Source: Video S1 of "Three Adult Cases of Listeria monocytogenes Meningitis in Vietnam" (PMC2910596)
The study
The authors describe adult patients with meningitis, with their clinical course, cerebrospinal fluid findings and treatment. Bacteria cultured from the cerebrospinal fluid were examined with standard laboratory tests, including colony Gram stain, catalase, hemolysis on blood agar, CAMP test, agglutination, growth at 4°C and microscopy of live culture.

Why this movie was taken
It documents the live-culture microscopy. It shows a hanging drop slide of an overnight brain heart infusion broth inoculated with Listeria monocytogenes from one patient (case 3); the text describes the culture used for this test as day-old and kept at room temperature. Magnification ×400. There is a single panel, and no stain, fluorescent marker or treatment is mentioned for this slide; the blue colour of the field is not explained. The bacteria are suspended in liquid, so they can lie at different depths and be in or out of focus. The movie has 441 frames of 636 by 480 pixels. Frame interval, total real time and scale are not given, and no clock or scale bar is visible in the first and last frames.

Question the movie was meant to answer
Do the bacteria move in the liquid, and if so, what does the movement of individual cells look like?

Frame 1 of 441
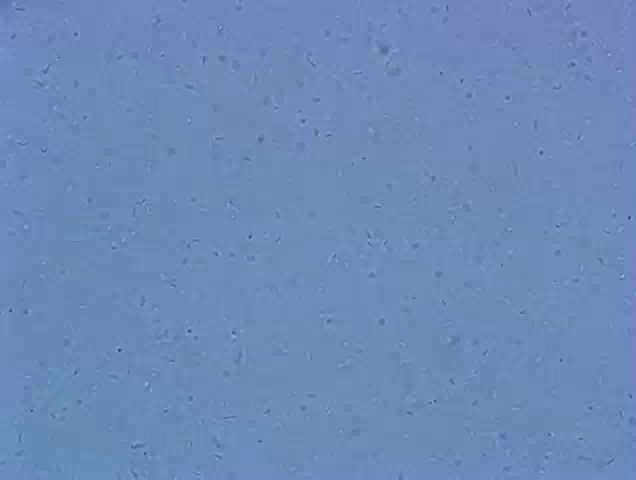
These are live Listeria monocytogenes from a patient's cerebrospinal fluid, suspended in nutrient broth as short, rod-shaped cells. Known work shows that each cell can carry a few flagella around its body, rotary motors driven by ion flow across the membrane, but builds them mainly below about 30°C. Near 37°C the repressor MogR shuts off the flagellar genes in most strains; in the cool its antirepressor GmaR relieves that block. This is why a room-temperature culture suits the test. Swimming here would be distinct from the ActA-driven actin propulsion Listeria uses inside host cells, since the drop contains no host cytoplasm.

The test is whether cells swim and turn end over end, the classic tumbling of Listeria, or only jiggle by Brownian motion or drift together with the fluid. Independent paths in different directions would favour flagella.

At the start, the population is dense but dispersed: mostly single short rods, a few apparent pairs that may be dividing or merely touching, and no large clumps. The rods point in all directions, with no alignment to suggest strong flow. Dark dots are probably rods seen end-on, and blurred discs cells at other depths. Flagella are too thin to resolve here, and one frame cannot yet show who is moving.

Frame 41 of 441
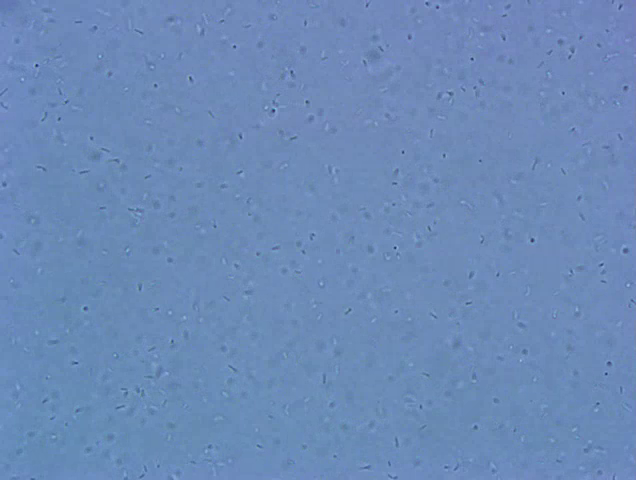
Some of the Listeria are already moving under their own power, slowly and each in its own way. One rod travels about four body lengths along a nearly straight path by frame 27. Another hardly turns until about frame 10, then swings round in a single sense through more than a full turn by frame 22 while shifting only about two body lengths. Of the cells that can be followed for 16 frames, roughly one in six moves two body lengths or more.

The whole population slips the same way by only about one body length over these 40 frames, so a weak shared drift exists but cannot explain such different paths. Brownian steps have no memory: they should seldom keep one heading for four body lengths or one sense of rotation for a whole turn. Rotating flagella are the known engine that could do both, though none is resolved here.

The extra cells now visible are faint ones that compression hid at the start, rather than growth.

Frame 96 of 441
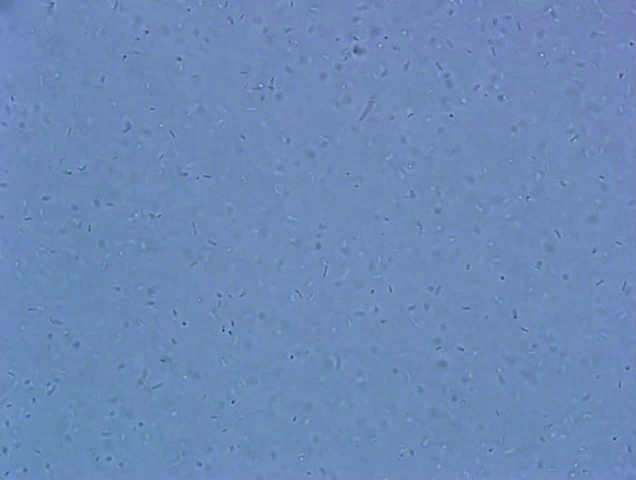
Single Listeria spin end over end, fast and persistently, while barely leaving their places. Between frames 46 and 54 one rod turns steadily in one sense through about 300 degrees, and between 66 and 74 another turns through about 320 degrees; each shifts less than a body length. Such cells alter their tilt by tens of degrees from one frame to the next, so they can be followed only frame by frame. A cell that seems to have vanished after several frames has often just turned or left focus.

Other cells travel: about one in six of those followed for 16 frames moves two body lengths or more, while the shared drift carries the population only about one body length in the whole interval. Steady one-way spinning is what unevenly directed flagellar thrust would produce, and is not expected of thermal rotation.

Two larger bodies move slowly. One is a compact clump. The other lengthens from a compact spot at frame 76 to nearly three body lengths by 96, so it is probably a filament or chain tipping into the focal plane. Cell density has not visibly changed.

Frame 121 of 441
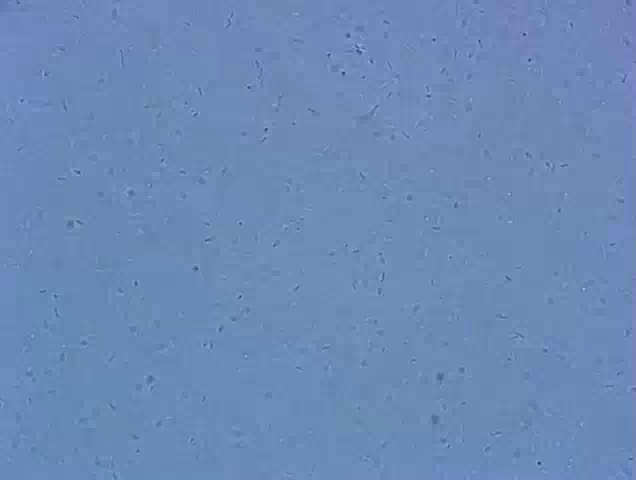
A few Listeria now make clear slow runs, alongside others that turn where they are. From frame 103 one cell covers about four body lengths in 16 frames on an almost straight path, tipping between short rod and dot as it goes. A second covers more than three body lengths between frames 102 and 118 in a very different direction. The shared drift over the interval is less than half a body length, so each cell is setting its own course, as flagellar swimming would do. That they tumble while advancing suggests thrust poorly aligned with the body.

The repeated change from dot to rod supports the earlier guess that dark dots are rods seen end-on.

The long body reaches about four body lengths near frame 104 while holding nearly the same slant, then blurs as if leaving the focal plane. The clump close to it stays in place but changes outline. The apparent thinning of faint cells in the current frame is compression, not cell loss.

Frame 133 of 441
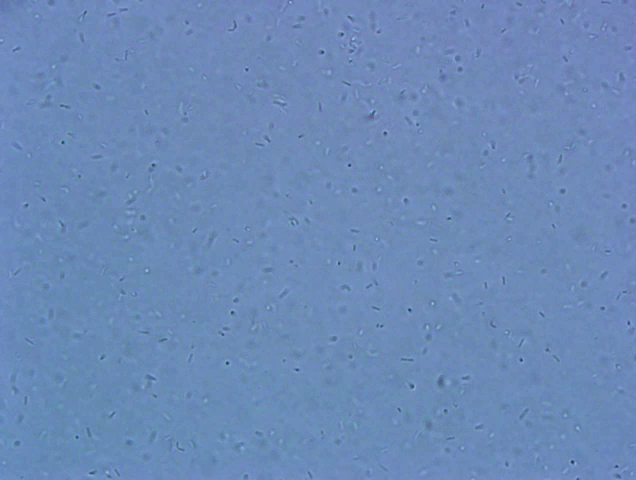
Individual Listeria are turning end over end nearly in place, and neighbours differ in speed and even in sense. From frame 127 one rod turns by some 20 to 90 degrees at every frame, always the same way, and completes about a full turn by 133; it looks nearly crosswise at both 131 and 133 only because it has made another half turn between them. A neighbour four to five body lengths away rotates in the opposite sense until it blurs by 131. A third rises from a dot into an upright rod by 129 and then stays there, and another nearby rod turns only slowly.

Opposite rotation in such close neighbours rules out shared flow or shear as the cause. Thermal rotation should reverse often, so a whole turn in one sense points to torque made by the cell itself, most probably by flagella pushing unevenly around the body. Cells that barely turn may have few working flagella or pause.

None of these rods makes a long run. The many extra cells reflect eased compression, not growth.

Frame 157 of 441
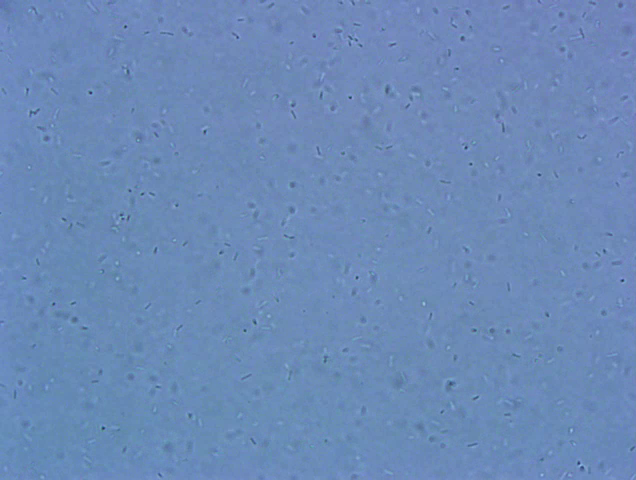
Some Listeria spin in place while others travel, so torque and thrust are not equally balanced from cell to cell. One rod turns steadily in one sense through a full turn in 11 frames, from 141 to 152, with its centre staying within about half a body length. Elsewhere, a cell moves more than three body lengths between frames 133 and 149 on a gently winding path, changing from a blurred disc to a sharp rod; it is probably swimming into the focal plane. About one in six cells that can be followed for 16 frames moves two body lengths or more.

The shared drift is only about half a body length over the interval, and a deep clump barely shifts, so flow cannot be carrying the travelling cell. Persistent spinning fits flagella that pull to one side, and travel fits flagella whose combined thrust happens to act along one line. Brownian motion is present too and probably adds the small irregular wobble.

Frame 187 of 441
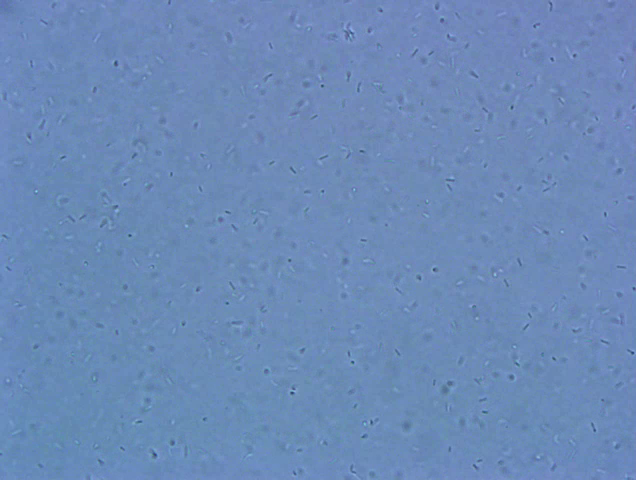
Listeria are both swimming slowly and spinning, and a swimming cell changes course. One rod moves about three and a half body lengths between frames 158 and 174, bending its path part-way and altering its tilt as it goes. The change of heading could come from a flagellum altering its pull, or simply from the body turning. Another rod, far from it, rotates in one sense through about 320 degrees between frames 164 and 172 with its centre almost fixed.

A deep clump hardly moves through the interval, and the population as a whole slips by less than half a body length, so no current carries the moving rod. Nor is the contrast between cells a matter of focus alone, since both cells can be followed in every frame. Most cells lie between these extremes, turning irregularly and progressing by one to two body lengths, which probably mixes weak thrust with Brownian motion.

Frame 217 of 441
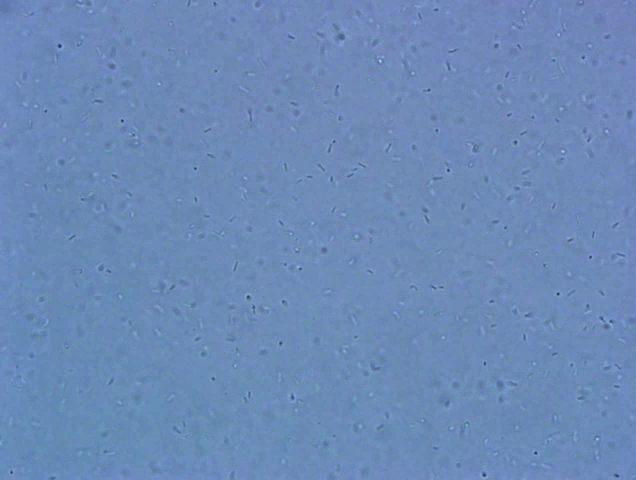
Joined or touching Listeria flex and turn together while single rods swim or spin beside them. The crossed-rod clump narrows to a Y-like shape between frames 197 and 201 and then blurs, so it is rotating or flexing and probably leaving the focal plane rather than being stuck rigidly to a surface. At frame 202 two rods stand end to end. By 206 the upper one has tipped end-on while the lower stays upright, and by 210 both lie nearly crosswise, still side by side. They behave like sister cells hinged loosely after division, each able to turn by itself.

A single rod elsewhere rotates in one sense through about 330 degrees in only six frames, from 205 to 211, without leaving its place. Another travels about three body lengths between frames 200 and 216. The shared drift is about one body length over the 30 frames, in a different direction from that cell's path. Individual thrust and torque, probably flagellar, therefore explain the single cells better than flow or thermal motion.

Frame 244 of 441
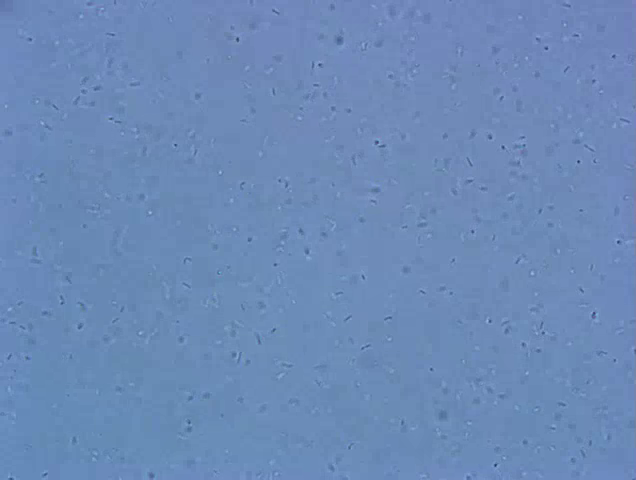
Listeria keep moving as individuals, and the slow creep that a few of them seem to share is not a current carrying them. A hooked pair moves about half a body length one way between frames 231 and 244, whereas the population's own drift is weaker and runs the other way. Around that pair, cells move in all directions. Elsewhere, one cell travels more than three body lengths from frame 219 to 235, alternating between dot and rod as it tips end over end. Another rod turns in one sense through about 270 degrees between frames 230 and 238 while shifting less than a body length. Self-generated thrust and torque explain both better than flow.

Two cells near the hooked pair form a V by frame 228, cross and blur, then lie apart again by 244. They are no farther apart at the end than they were at 226, so they may be sisters flexing at a hinge or two cells passing, and separation is not shown. The larger number of blurred cells late in the interval reflects compression and depth.

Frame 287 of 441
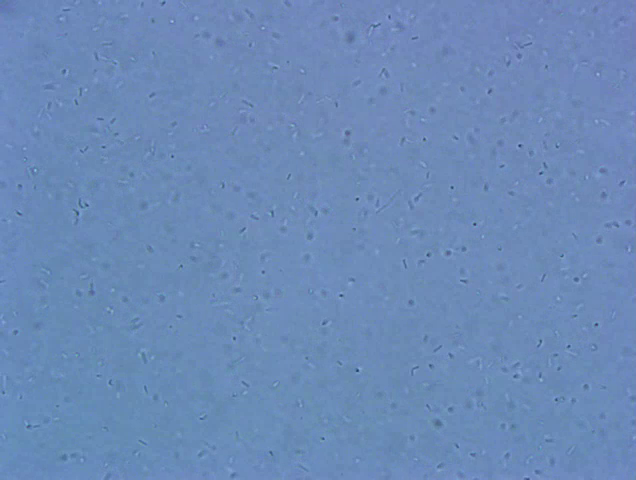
Even an unusually long Listeria body now turns steadily, which strengthens the case for self-generated torque. It first appears foreshortened near frame 250, tips into the focal plane by 258 and is then about four body lengths long. Its slight beading near frame 282 and a small kink at 274 suggest a chain of joined cells rather than one undivided filament. It rotates in one sense from a shallow slant through crosswise to the opposite, steeper slant by 287, about 70 degrees in all, with its centre staying close to the same spot.

Viscous drag on rotation rises roughly with the cube of length, so thermal turning should be far slower and more halting here than in single rods. Several members' flagella pulling unevenly could drive the steady swing.

Single rods keep spinning separately: two turn through nearly 300 degrees each, between frames 263 and 269 and between 274 and 283, in opposite senses. Another swims about three body lengths from 271 to 287. The shared drift stays weak, less than a body length in all.

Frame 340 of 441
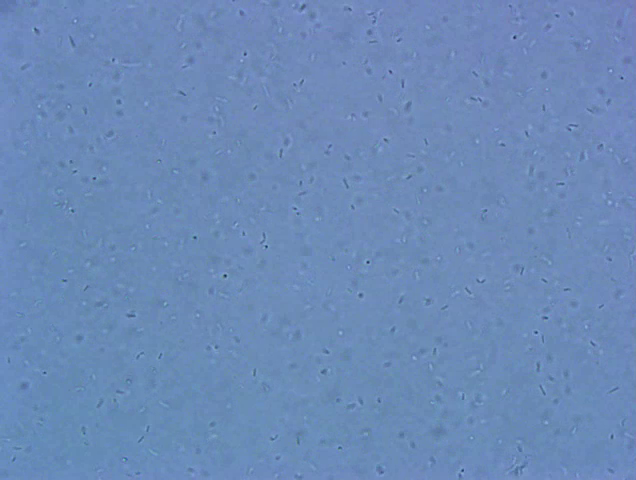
The long Listeria chain finishes its swing and then tips out of the focal plane. Its slant steepens until it stands upright near frame 303 and leans slightly past upright by 308, about 120 degrees of turn since frame 258, while its centre hardly moves. It bends at the middle from about 303 to 314, as joined cells would and a single stiff rod would not. From 317 to 326 it shortens, and a faint remnant, probably the same chain, swings back the other way by 335. It is therefore tumbling in three dimensions rather than rotating flat. So large and steady a turn in so long a body is not expected of thermal motion.

A single rod turns much faster, making a full turn in one sense between frames 325 and 334 within about a body length of where it began. Another swims about three body lengths from frame 303 to 319, flickering between rod and end-on dot as it advances. The shared drift is only a little over a body length in the whole interval, and cells head in all directions, so flow does not explain these differences.

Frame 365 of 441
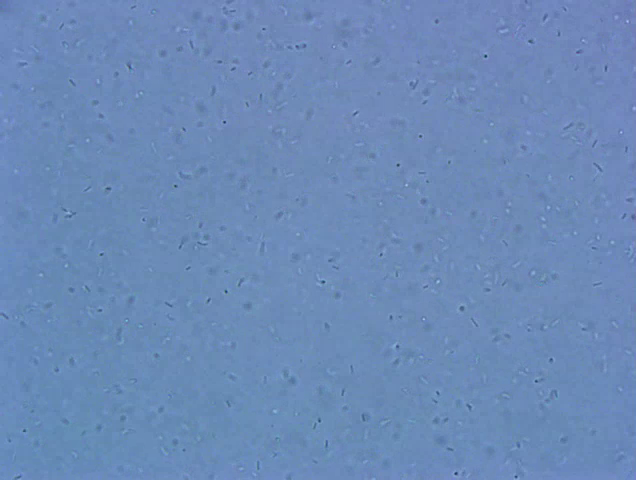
Neighbouring Listeria keep moving independently, some swimming and some spinning. One cell makes a quick run, a little over two body lengths in the eight frames from 340 to 348, then slows, bends its course and fades from focus near 356. This burst is fast for this population, yet it is still only about a quarter of a body length per frame. Another rod stays within a body length while it rotates in one sense through about 290 degrees between frames 341 and 350.

Burst-like travel followed by slowing suggests thrust that comes and goes, perhaps as flagella work together and then pull apart. The shared drift is only about half a body length over the interval, so it contributes little. Brownian motion is too forgetful to keep up either the run or the one-sided spin.

Blurred bodies sharpen and others fade at the same time, which means cells are changing depth separately and the focus was not simply shifted.

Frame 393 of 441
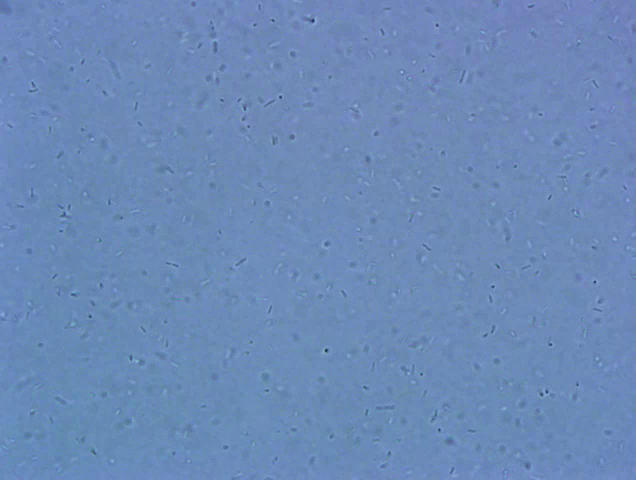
Listeria spin at distinctly uneven speeds, and some swim at the same time. One rod turns nearly a full circle in one sense from frame 364 to 382, drifting only about a body length, at a pace that varies from a few degrees to more than 40 degrees per frame. A slender rod or end-to-end pair turns through about 250 degrees between frames 372 and 385, passing from oblique to upright to crosswise and onward without reversing. Another cell travels about three body lengths on a curved path between frames 371 and 387. Roughly a quarter of the cells that can be followed for 16 frames move two body lengths or more, while the shared drift is under one body length.

An uneven pace in a constant sense suggests torque that is always present but varies, as would happen if several flagella pull on one body and sometimes work against each other.

A small cluster elsewhere stays almost fixed while its outline changes from a crosswise row to a branched shape. Its members are probably flexing or rolling together, and its steady place again argues against a strong local current.

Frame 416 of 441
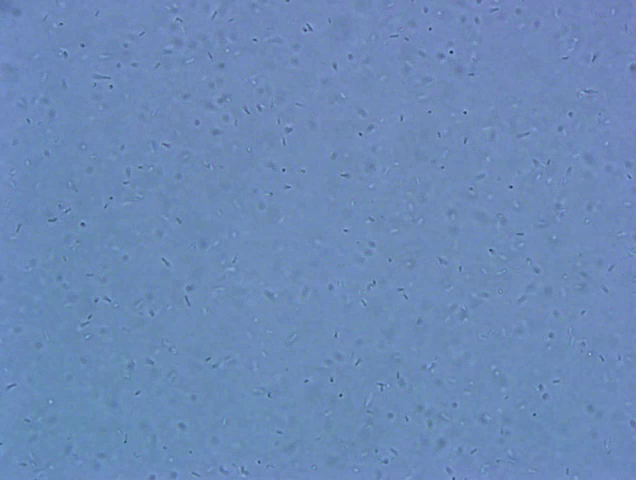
Individual Listeria still spin and swim separately. One rod rotates in one sense through about 310 degrees between frames 401 and 409, within a quarter of a body length of its starting place, while a dark dot beside it, probably a rod seen end-on, does not swing with it. Another cell moves nearly three body lengths from frame 396 to 412. It starts as an oblique rod, passes through an end-on dot near 404 and becomes a rod again as its path bends, so it tumbles while it advances.

A small group of end-on dots nearby shifts much less. The population as a whole slips by about two thirds of a body length over the interval, much less than the swimming cell covers and in another direction.

Spinning beside a cell that does not spin excludes local shear as the driver, since shear would turn both. The difference is more likely to lie in the cells themselves: how many flagella each one has, where they sit and whether their motors are running.

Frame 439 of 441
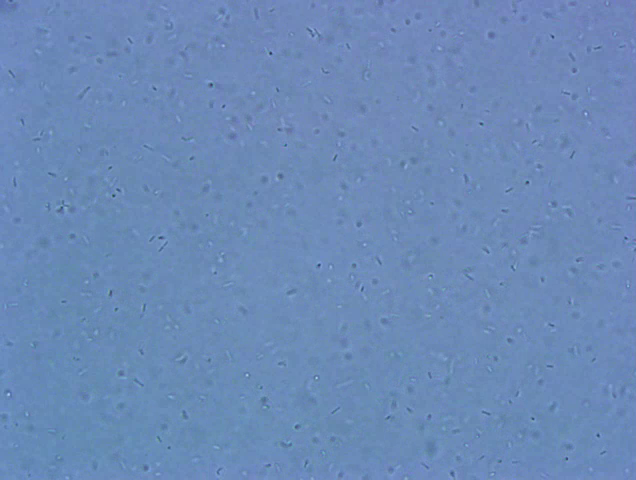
The Listeria end the recording as active as before, with spinning, swimming and stopping all visible in separate cells. One cell moves about three body lengths between frames 416 and 432, against the shared drift, changing from rod to dot and back as it tips end over end. Another rod rotates in one sense through about 260 degrees in six frames, from 421 to 427, hardly leaving its place. A third turns through about 200 degrees from 421 to 432 and then nearly stops, keeping its slant to within about 25 degrees until 439. Near the branched clump's level, a rod flickers between dot and short rod every few frames and stays within about a body length.

A turn that is steady and then ends is hard to explain by thermal motion, which should neither keep one sense for so long nor pause. Motors that drive the body and then stop or come into balance would explain it.

The movie therefore shows self-driven tumbling and slow swimming, consistent with Listeria's reputation. Flagella remain the probable rather than the demonstrated cause, because they are not resolved and no non-motile control is shown.

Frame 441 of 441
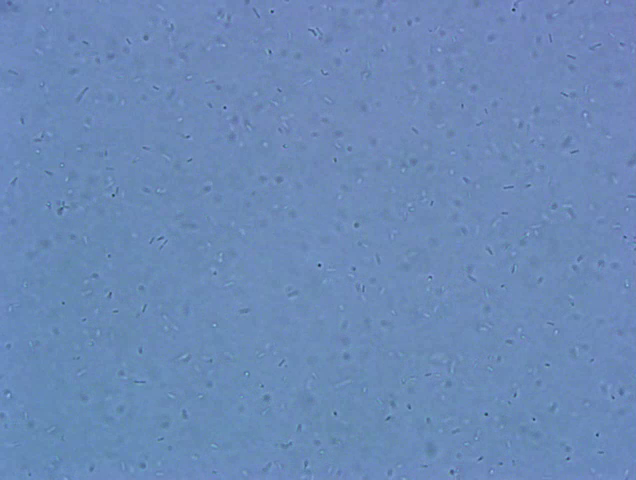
The Listeria end the movie turning individually, and much of the turn happens within one or two frames while their centres move less than about a body length. One slender rod or end-to-end pair swings from steep to nearly crosswise in one sense. Two separate rods shrink to end-on dots, one of them turning back into a rod with a different slant in the very next frame. The branched clump hardly moves.

Rods that stay in focus can be matched between consecutive frames, so cells that seem to disappear have mostly tipped or changed depth, and have not swum away at speed.

Three frames are too few to test for runs or for a constant sense of rotation. They do continue the quick individual turning already seen, in which whole turns in one sense, and opposite senses in neighbours, pointed to torque made by each cell. Flagella are the likely source, though they are too thin to be seen.

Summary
Listeria monocytogenes swims with flagella that, in most strains, are built mainly at or below about 30°C: MogR represses their genes near 37°C, and GmaR lifts that block in the cool (PMC9638930, PMC3150276). A room-temperature culture therefore favours motility, though flagella are not resolved here. Throughout the movie, dispersed rods, joined pairs and small clumps move individually. Some rods spin end over end through a whole turn or nearly so in one sense, often in only 6 to 11 frames, while hardly leaving their places (frames 46 to 54, 127 to 133, 141 to 152, 205 to 211, 325 to 334, 401 to 409). Others make slow runs of three to six body lengths, often tipping as they go (frames 1 to 27, 103 to 119, 142 to 174, 219 to 235, 416 to 432). Many cells do little of either. A long chain turns about 120 degrees between frames 258 and 308, bends, then tips out of focus. A weak shared drift carries the whole population about one body length every 45 frames. No growth is evident.

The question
Largely answered. The bacteria move, and they move by themselves. Brownian rotation has no memory, yet rods here keep turning in the same sense from frame to frame: 42 of 601 tracked stretches turn half a circle or more, where random reversals of the same steps would give about three. Travel is just as persistent: after subtracting the drift, displacement grows nearly in proportion to time over the first 16 frames or so, and about half the cells followed for 20 frames or longer get two body lengths or more from where they started. These tests do not depend on the unknown frame interval. Flow or shear does not explain it, because headings point equally in all directions, both senses of rotation are equally common, and neighbours turn the same or opposite way equally often. The movement of individual cells is therefore end-over-end tumbling in place, or slow winding swimming with tumbling. No cell was found to keep a speed above about a third of a body length per frame for several frames, so fast straight swimming is absent or rare. Flagella are the probable engine: in other strains, mutants lacking flagellin or the motor are non-motile in wet mounts (PMC2664462). This movie has no such control, so it does not prove the cause.

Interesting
1. Rods spin in one sense at steady or uneven rates, and neighbours may spin in opposite senses. Four to six flagella around the body (PMC10470941) may push unevenly, giving torque without much thrust. I am confident that the spinning is active, less so of its mechanism. Timed tracking of wild type beside flaA and motAB mutants, with stained flagella, would test it.

2. Swimming is slow and usually combined with tumbling, and many cells hardly move. Motility may be weak in a day-old broth, or expression of flagella may vary between cells. Confidence in the pattern is high, in the cause low. Tracking in three dimensions across culture ages and at room temperature versus 37°C, with flagellin reporters, would separate these.

3. Pairs, clumps and the long chain flex while staying together (frames 193 to 217, 303 to 314 and 374 to 393). Sisters may stay hinged after division until autolysins secreted through SecA2 cut the cross-wall; mutants in that pathway form long chains (PMC4517056). Confidence that joined cells flex is moderate; no separation is demonstrated. Time-lapse with membrane dye and autolysin mutants would test the hinge.

